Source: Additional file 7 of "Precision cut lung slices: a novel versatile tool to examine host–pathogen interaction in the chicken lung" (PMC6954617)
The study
The authors cut thin living slices from the lungs of immunologically mature chickens, keep them in culture, and test them as a model for viability, tissue structure, inflammatory responses and encounters with particles, bacteria and viruses.

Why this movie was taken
It is part of the live imaging of immune cells in the slices. A 500 µm slice from a CSF1R-eGFP transgenic chicken was given red fluorescent 1 µm latex beads at 3 days after slicing. Green is eGFP driven by the CSF1R promoter and enhancer, which marks cells of the mononuclear phagocyte lineage (high in macrophage-lineage cells, low in granulocytes). Red is the beads. Single panel, cropped to a region of interest, with black side borders; widefield live-cell microscope, ×10 objective, 37 °C, 5% CO2. Imaged every 3 min for 18 h; the file has about 181 distinct frames, so the interval or span shown is uncertain. No clock or scale bar.

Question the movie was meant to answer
How do the green cells in the cultured slice behave over time, and what, if anything, happens between them and the beads?

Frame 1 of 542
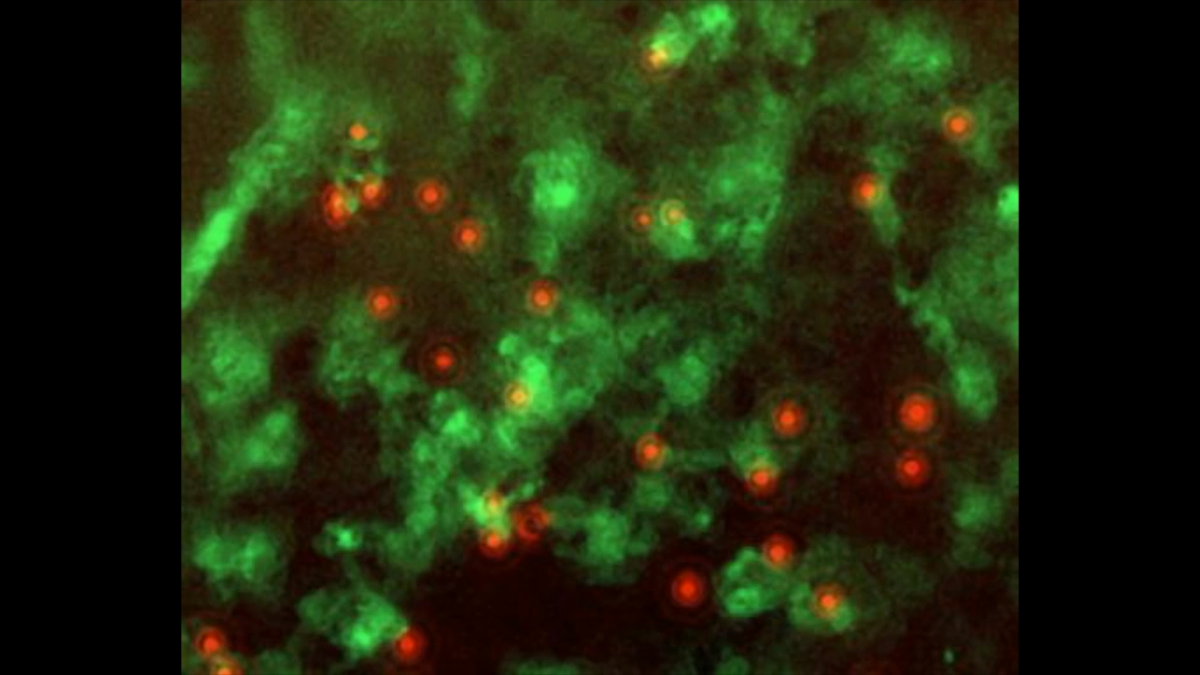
The slice is living chicken lung, in which stiff air-conducting parabronchi open through small atria into a mantle of air capillaries interwoven with blood capillaries. Birds are known to have few free macrophages on the resting airway surface, so much of the defence falls to phagocytes in the atrial and interparabronchial tissue. The CSF1R reporter marks these mononuclear phagocytes. Slicing cut off the blood supply, so no new monocytes can arrive from circulation, and any response must come from cells already in the slice. The 1 µm beads are about bacterial size but carry no microbial signals, so they test whether the phagocytes can still find, bind and engulf a particle, probably through scavenger-type receptors and an actin-driven cup.

Three days after slicing, the phagocytes still express the reporter strongly. They form irregular clusters and, at one edge, an elongated band that probably follows a septum or vessel, separated by reporter-poor regions that may be airspace or unlabelled tissue. Many beads lie alone in those regions, apparently not yet captured, while others coincide with bright cells, including one in the central cluster. These may already be bound or swallowed, but widefield overlap through a thick slice cannot prove uptake; shared movement of bead and cell would be stronger evidence.

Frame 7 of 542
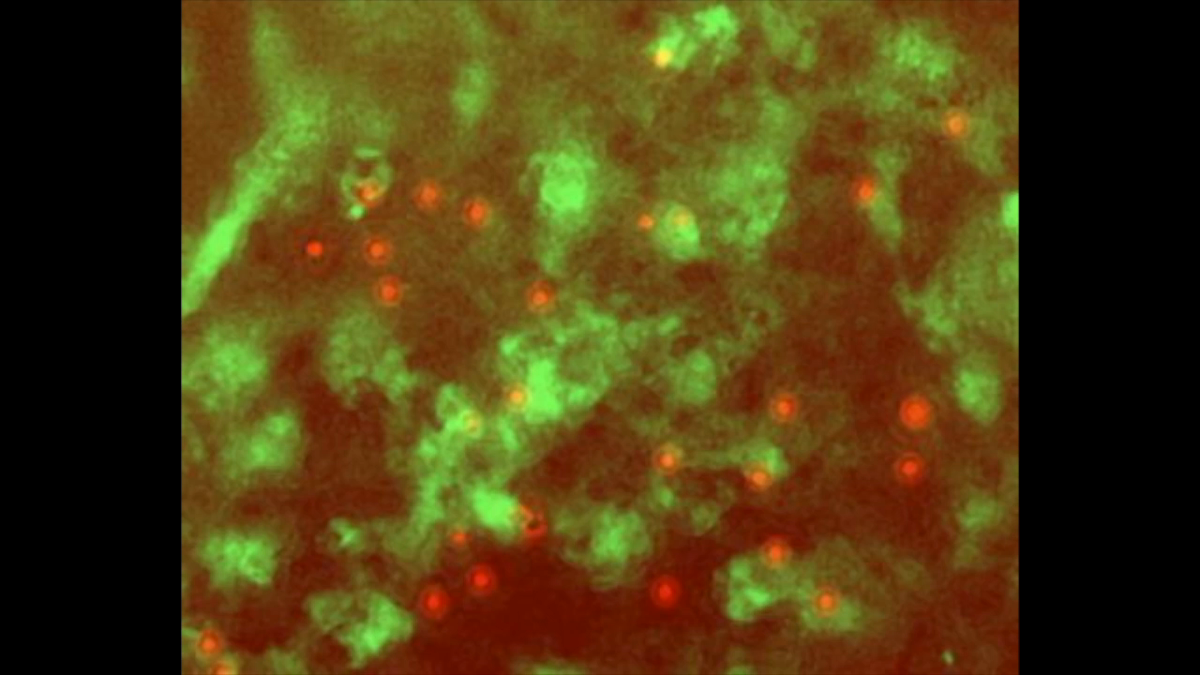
The phagocytes are actively reshaping while staying in place, and many beads are still moving independently of them. In the central cluster, a bright cell briefly pushes out a blunt lobe and then largely draws it back, and the cell at the cluster's lower end becomes more compact. This is probably actin-driven surface probing, so these cells are alive and motile three days after slicing.

Most bead rearrangement comes in the first step, after which positions barely shift. Several beads in reporter-poor areas jump or appear without a cell nearby, which suggests settling or fluid drift rather than carriage. The two beads over the lower cell are no longer there, so that overlap was probably not firm capture, while another bead arrives over label higher in the cluster and stays. The bead beside the central bright cell stays put, as do some isolated beads, so staying still does not prove uptake. Near the band, two beads leave an arched phagocyte, which then closes into a ring; the remaining bead lies over the ring's rim, not in its dark centre, so engulfment is possible but not shown. The brighter background affects both channels, so it is not evidence of reporter induction.

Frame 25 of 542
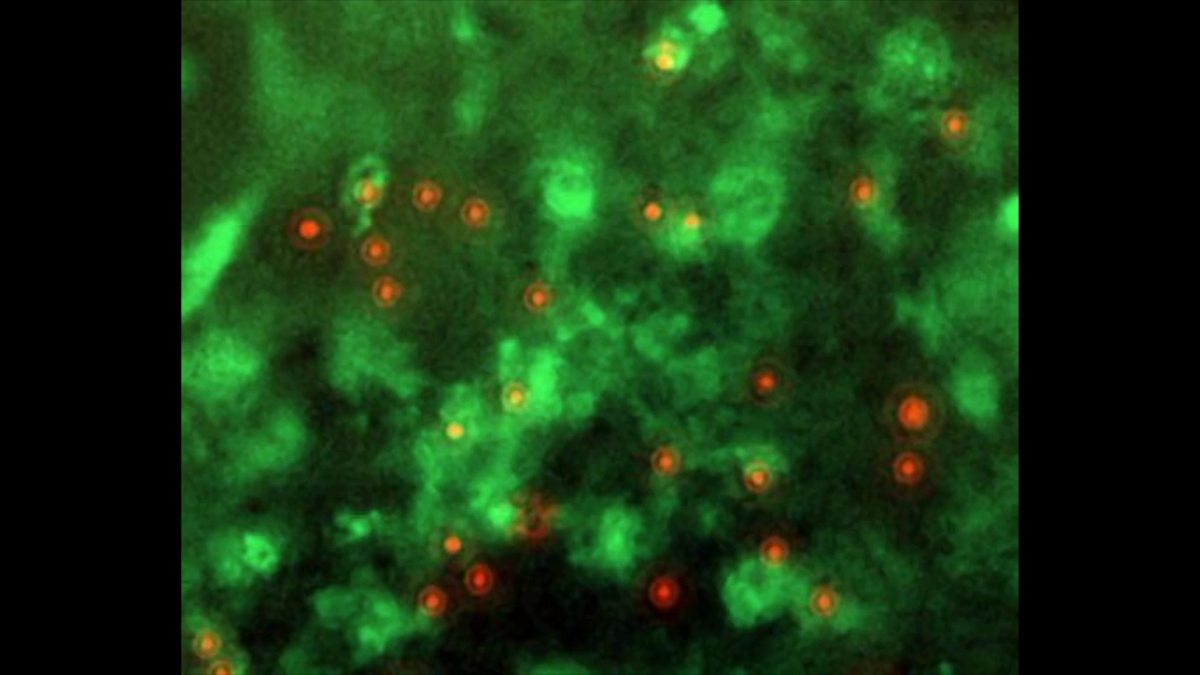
The phagocytes keep reshaping around beads without clearly hauling them away. Next to the band, the labelled ring changes outline and shifts its small trailing process while its bead stays put over the rim. The ring's dark centre holds no bead, so this may be a phagocyte spreading beside a particle, or around a vacuole, rather than taking the bead in. In the central cluster, one bead beside the brightest cell stays fixed. The bead that recently landed there sharpens from a haloed to a compact spot, so it has changed depth, and it shifts slightly while lying over label, the better candidate for attachment. The cluster's lower cell continues to shrink.

The band steadily shortens into a tapered spindle. A septum or vessel should not do this, so it is more likely one or more elongated phagocytes contracting or leaving focus, and I would revise the first note.

One bead near it creeps steadily while its neighbours stay still, which rules out stage drift. Another, in a reporter-poor area, jumps early and then jiggles. With no bright cell at either, weakly labelled cells or local fluid could be moving them. Background brightness flickers and carries no biological meaning.

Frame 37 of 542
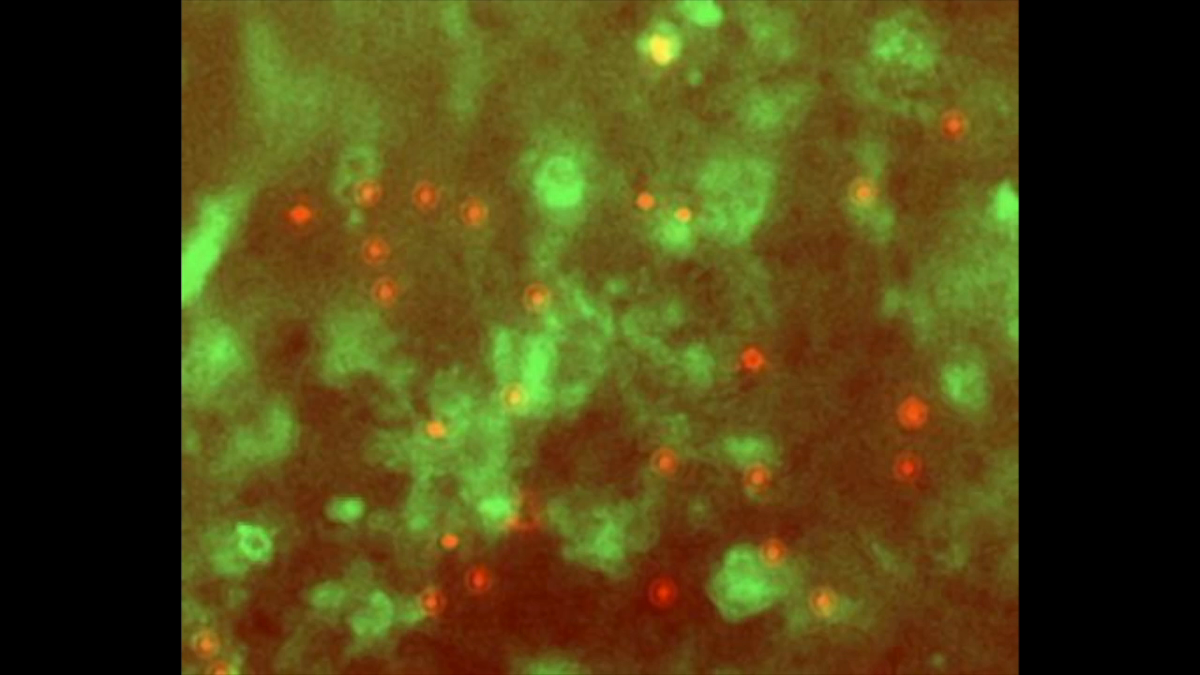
The tissue itself is now moving, and this separates beads that belong to it from beads that do not. Most labelled phagocytes, near the cluster and far from it, shift together in the same direction, probably from slow slice settling or contraction rather than coordinated migration. The many haloed beads stay fixed, so they probably lie on another surface, such as the dish.

The labelled ring near the band slides off its bead, and the bead beside the brightest central cell lags behind its tissue. My earlier reading of these as possible engulfment or attachment is therefore weakened, and the band's shortening may partly be tissue leaving the field.

Better candidates move with cells: a close pair travels with its labelled patch, and the bead in the uppermost bright cell stays within that cell's outline as it becomes rounder. The cluster's sharper bead moves farther than the surrounding tissue, suggesting local carriage. Internalisation remains unproven. A ragged cell below the cluster also becomes compact, consistent with continued reshaping.

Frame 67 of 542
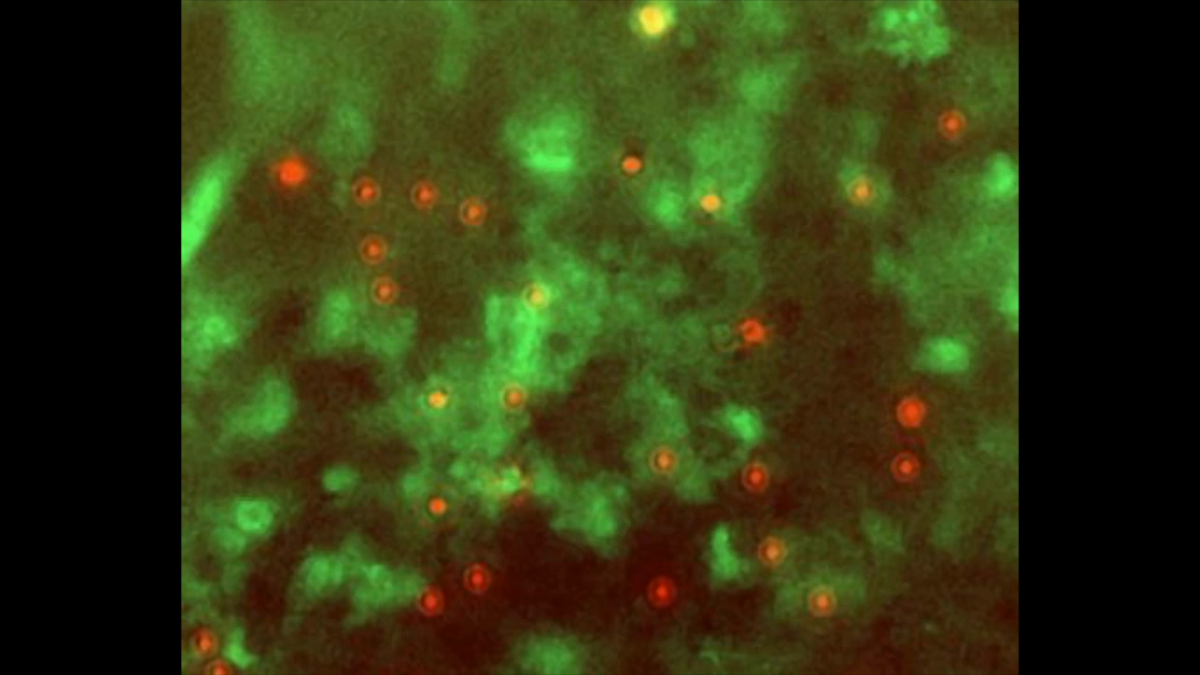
The slice keeps creeping in the same direction, and against that shared drift one bead now moves on its own path. The close pair splits: one bead travels with the tissue, while the other jumps and then runs steadily sideways, against the drift, from its small labelled patch to the edge of the larger labelled cell beside it. I would correct the last note, since the pair was not held together. A phagocyte process may be pulling this bead, although an unseen cell or local flow remains possible.

The uppermost cell and its bead still move together, which strengthens attachment or uptake. Several beads in reporter-poor areas also follow the tissue, so shared movement alone does not require a labelled phagocyte.

The cluster's lower cell spreads over ragged bead-channel material beside it and becomes patchy, perhaps contacting a bead clump or debris. The large rounded cell below and to one side hollows into a crescent and sends a broad, fainter lobe toward the cluster. The lobe then separates and settles at the cluster's edge, leaving a narrow bright remnant behind. This is either one cell pulling apart, possibly dying, or two overlapping cells parting as one crawls away. The bead beside the remnant does not move.

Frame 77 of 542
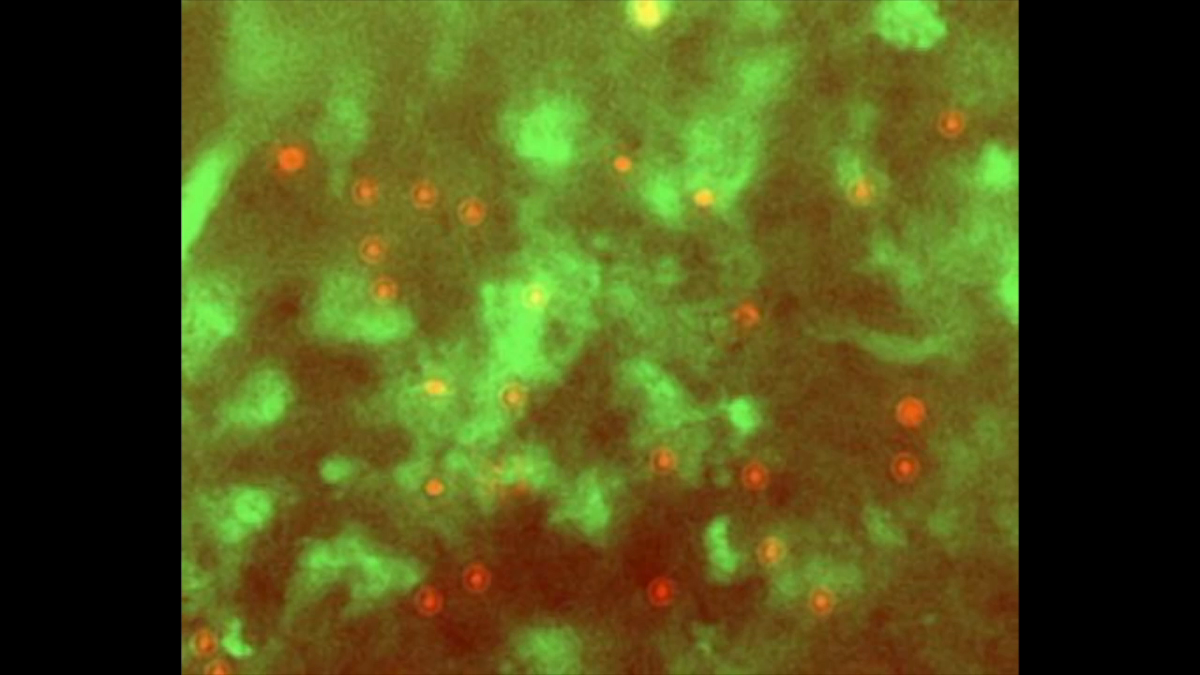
The phagocytes keep changing shape, most strikingly a rounded cell on the far side of the reporter-poor gap from the central cluster. It shifts only slightly at first, then in the last step gives way to a long, thin, curved profile reaching toward the cluster. This is probably rapid cytoskeletal extension by the same cell, although a second cell entering focus could look similar. It contacts no bead. Beside the cluster, a diffuse patch condenses into an elongated body, and a fine strand now links it to a compact neighbour, perhaps a process or retraction fibre.

The bead that ran sideways has stopped at the edge of the larger labelled cell and now drifts with it, which favours attachment but does not show engulfment. Most other bead movements follow the tissue creep, while the haloed beads stay fixed. The narrow remnant below is still bright and bends again, so death now looks less likely. The final brightening affects both channels and is not reporter induction.

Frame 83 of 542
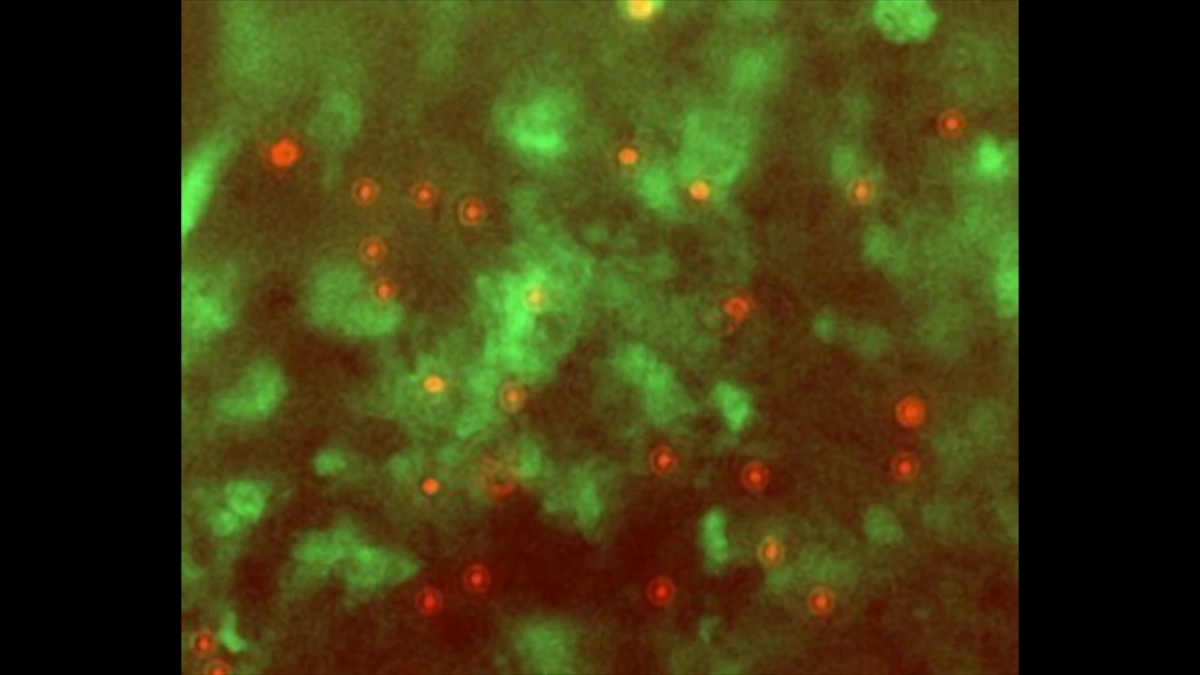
The phagocytes keep remodelling, but their long extensions last only briefly. Across the reporter-poor gap from the cluster, the thin curved profile fades and then leaves two small faint patches, without having contacted a bead. That could be retraction, but a thin, fast-moving cell crossing the focal plane fits equally well, so my earlier reading of extension by the rounded cell is less secure. The strand beside the cluster also disappears, and its compact partner turns from rounded to angular, as if a transient process or retraction fibre had let go. The crescent-shaped remnant straightens into a short rod, further evidence of a live cell.

The bead near the small labelled patch above the cluster moves toward that patch in the last step, against the tissue creep; a weakly labelled process may be pulling it, or local flow may be pushing it. Its former neighbour remains at the larger cell's edge. The ragged bead-channel material becomes more ring-like as label over it recedes, which gives no support for uptake there.

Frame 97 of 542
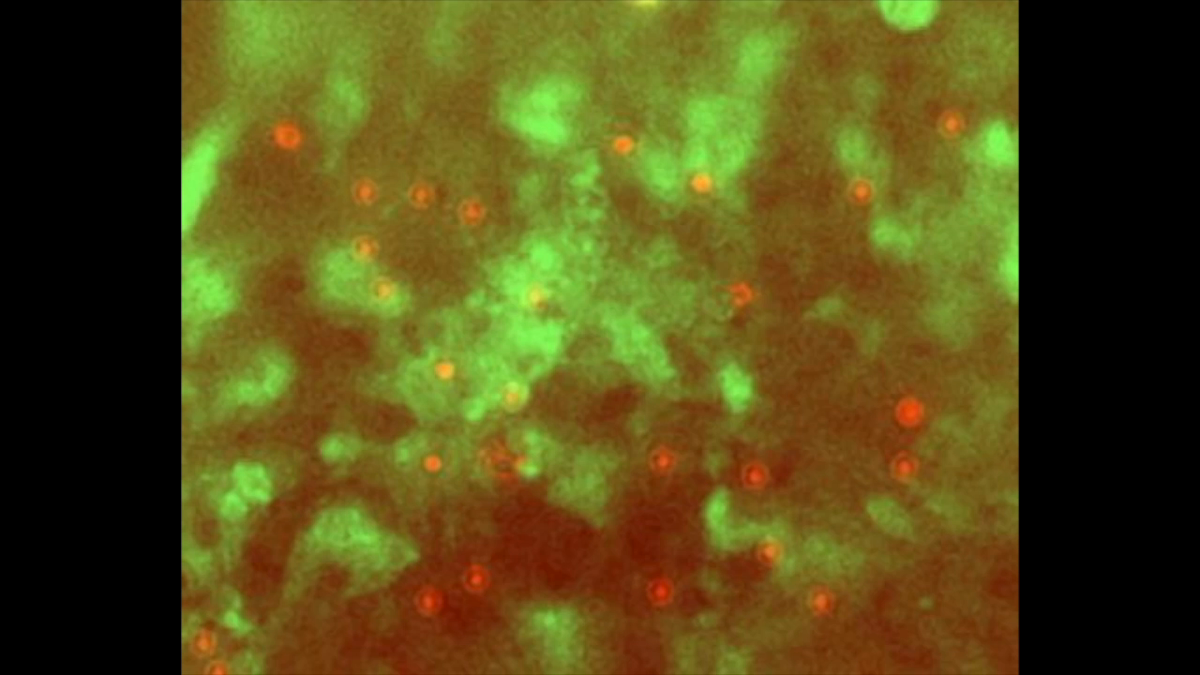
A phagocyte at the upper edge of the central cluster is now clearly on the move. Small rounded granules appear first at that margin, then a lobed front advances, arches over a darker pocket, and finally narrows into a beaded column reaching toward the bead near the small labelled patch, without touching it. The stepwise advance suggests directed, actin-driven protrusion; the granular texture may reflect vesicles or membrane blebs, and a cell moving over the cluster remains possible. The haloed central bead stays put as label moves around it, arguing against carriage.

The bead ahead of this column first moves away from the patch and then partly returns, so my suggestion that a process was pulling it is weaker. The former rod-shaped remnant sends a side arm toward its neighbouring haloed bead, reaching it in projection without moving it. Another previously fixed haloed bead shifts sideways beside a labelled patch, perhaps nudged by that cell. None of these contacts demonstrates uptake. The tissue creep continues.

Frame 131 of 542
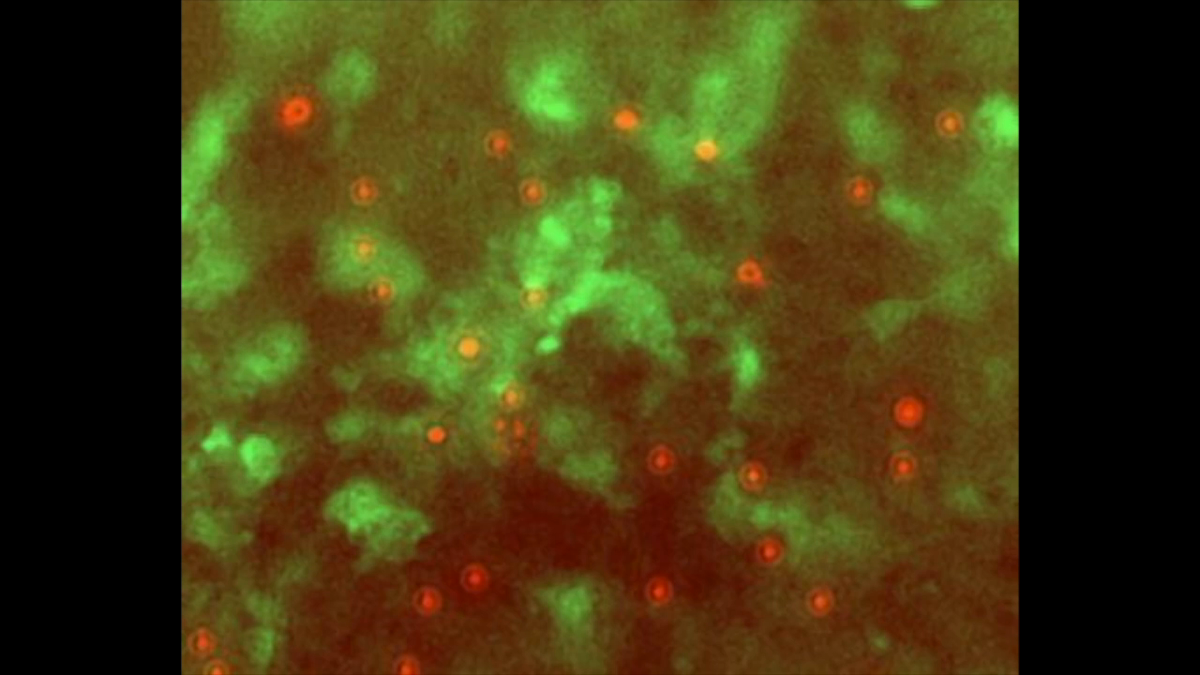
The phagocyte at the cluster's upper edge is probing rather than travelling, so I would correct my reading of directed advance. Its beaded column curls to a knob, collapses into a broad lobe, then sends a thin strand almost to the bead ahead. The strand withdraws to a small knob and then a blunt lobe, while the bead keeps following the tissue. Repeated actin-driven protrusion without a lasting grip is likely.

Deeper in the cluster, the sharper bead moves steadily sideways beyond the shared creep while staying over label. This strengthens the case for local carriage, though not internalisation. By contrast, two haloed beads apparently jump together early to just outside the lobe and then stick, suggesting flow, displacement or an unseen cell.

Elsewhere, a large phagocyte draws in its long tail and becomes compact. The side arm near another haloed bead disperses, leaving that bead in place, so that contact did not become capture.

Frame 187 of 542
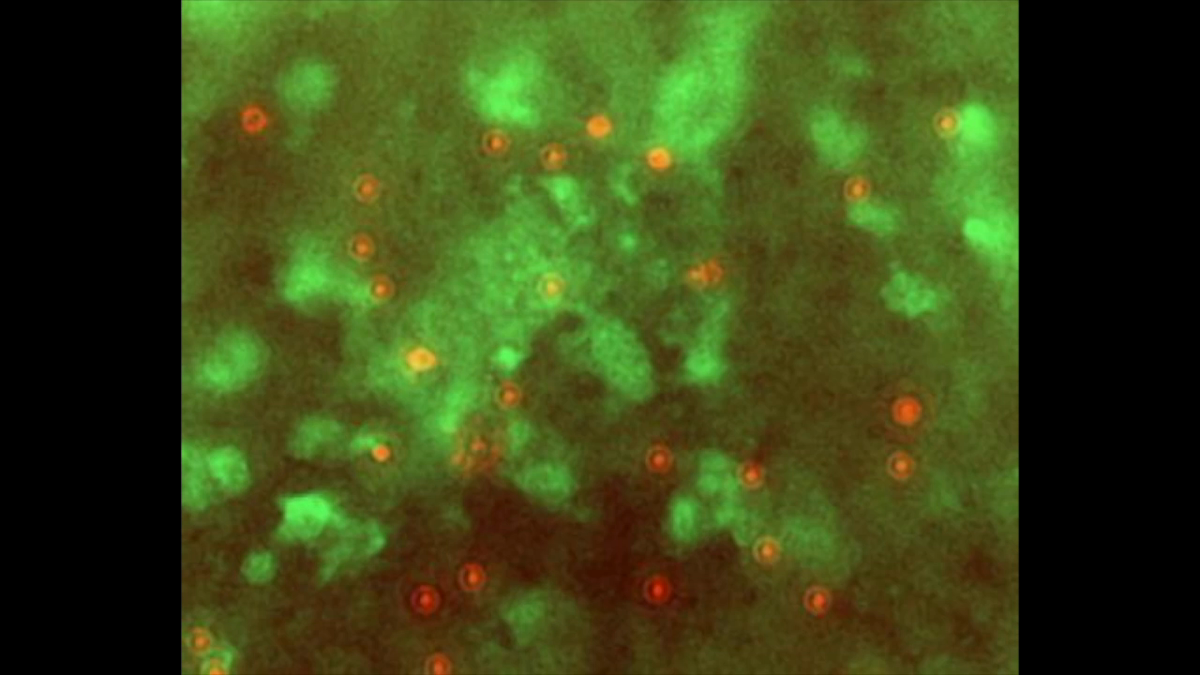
The tissue creeps only slightly until late in the interval, when within about two images the whole slice lurches sideways and partly back along its earlier path, probably by relaxing or losing adhesion, while the haloed beads stay fixed. After the lurch it settles into a slow sideways creep. This is a sharp test of capture: one phagocyte slides out from under a haloed bead it had overlapped throughout, so that bead was never held. The sharper cluster bead, the bead at the larger labelled cell and the bead clump all travel with the tissue, so they are attached to it or lodged in it. The cluster bead no longer outpaces its surroundings, which weakens my case for local carriage. Beside another sharp bead, label condenses into a small cap that moves with it, a promising contact but not proven uptake.

Two haloed beads at the cluster each make one abrupt hop, at different times, perhaps nudged by neighbouring cells.

The cluster loosens as its arch breaks, leaving an oval cell. Across the gap, a newly visible phagocyte stretches into a thin curve, then compacts with little net travel through the tissue, again suggesting probing.

